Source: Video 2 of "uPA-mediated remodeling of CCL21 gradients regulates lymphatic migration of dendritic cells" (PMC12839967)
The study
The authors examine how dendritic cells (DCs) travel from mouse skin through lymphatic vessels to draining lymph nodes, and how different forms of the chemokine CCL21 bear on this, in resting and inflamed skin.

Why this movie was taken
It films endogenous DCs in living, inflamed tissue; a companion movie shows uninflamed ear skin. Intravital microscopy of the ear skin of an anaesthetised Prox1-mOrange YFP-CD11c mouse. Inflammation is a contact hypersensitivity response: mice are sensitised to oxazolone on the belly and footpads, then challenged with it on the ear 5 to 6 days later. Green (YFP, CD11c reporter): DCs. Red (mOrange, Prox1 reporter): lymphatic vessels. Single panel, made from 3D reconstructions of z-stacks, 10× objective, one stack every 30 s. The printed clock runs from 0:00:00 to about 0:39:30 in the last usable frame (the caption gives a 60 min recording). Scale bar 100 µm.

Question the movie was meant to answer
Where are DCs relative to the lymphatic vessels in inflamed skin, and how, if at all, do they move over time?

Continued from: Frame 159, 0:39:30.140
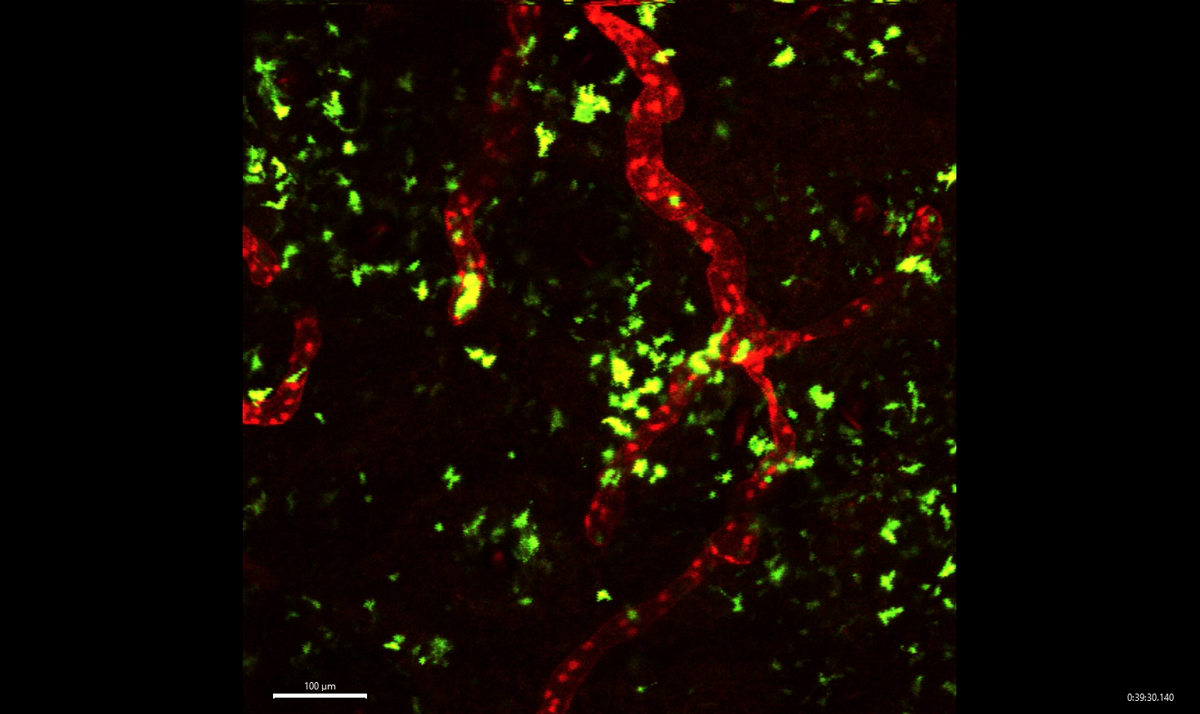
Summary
Initial lymphatics are the drains by which DCs leave skin. From other work, lymphatic endothelium presents CCL21, which CCR7-bearing DCs follow to the vessel; they pass gaps in its wall and crawl inside (PMC3856852). Here the Prox1-marked capillaries hold still while CD11c-YFP cells work around and over them. Most interstitial DCs reshape in place, typically moving under 2 µm in five minutes, and the dense cluster beside the branch point loosens but stays. A few single DCs instead reach vessels and appear to enter: at the lower blind tip (0–7 min), beside the far-side blind tip (straddling at 0:00, drawn in by about 15 min), through the side wall of the lower branch (contact 13:30, within by 24:30), and on the main capillary just beyond the junction (28–31 min). Afterwards they crawl. The far-side DC moves about 50 µm away from the tip between 9:30 and 39:30, and a main-capillary cell moves in steps about 45 µm over 40 min. One rounded cell makes three fast runs toward a blind end (about 27–29, 30–31 and 37:30–39 min). DCs also gather into a band below the junction. Such individual, intermittent movement fits active crawling.

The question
In inflamed skin, DCs lie both in the interstitium and on lymphatics, concentrated at some blind ends and around the branch point. Most interstitial DCs stay put and there is no mass approach, but individual cells do cross from outside the vessel outline to inside it, at blind tips and at side walls. Between 14:30 and 34:30, the area of DC signal over the lower branch and junction rises by roughly half or more, while it falls by about a quarter off the vessels. On vessels, DCs crawl slowly and intermittently in both directions, so there is no uniform flow of cells; intermittent crawling and arrest are also typical of DCs inside inflamed ear capillaries in earlier work (PMC6440485). Drainage out of a blind end should run toward the junction, but the direction of flow beyond it is not shown. Flattened depth means each crossing strongly suggests, rather than proves, entry into the lumen. DCs are sparser in the companion movie of resting skin, but one field each, at different magnification, cannot show what inflammation changed. No role for CCL21 can be read, as it is not imaged.

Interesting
The apparent entries take different times: about three minutes on the main capillary, about ten on the lower branch, and at least fifteen beside the far-side tip, where the cell is pinched to a thin strand. Gap size or local cues may differ; DCs prefer multicellular endothelial junctions where CCL21 is secreted (PMC11294460). I am fairly confident of the crossings, not of the cause. Optical sections with junction, basement-membrane and CCL21 staining after imaging would test it.

The DC mass in the upper blind end reshapes for 40 min without leaving, while DCs elsewhere move on. The cells may be held by adhesion, by mutual contact or by weak directional cues; they could also be resident macrophages. Its persistence is clear, its cell identity uncertain. CCR7 or integrin blockade and macrophage markers would help.

One cell runs repeatedly at about 15 µm/min toward a blind end, well above its neighbours, and stops against another DC. It can be followed from 22:45, so two cells mistaken for one is unlikely; it may be scanning the vessel. Oxazolone inflammation is known to reduce lymphatic drainage (PMC4050031), which would make such upstream travel easier. A luminal lymph tracer would show its position and the flow direction.

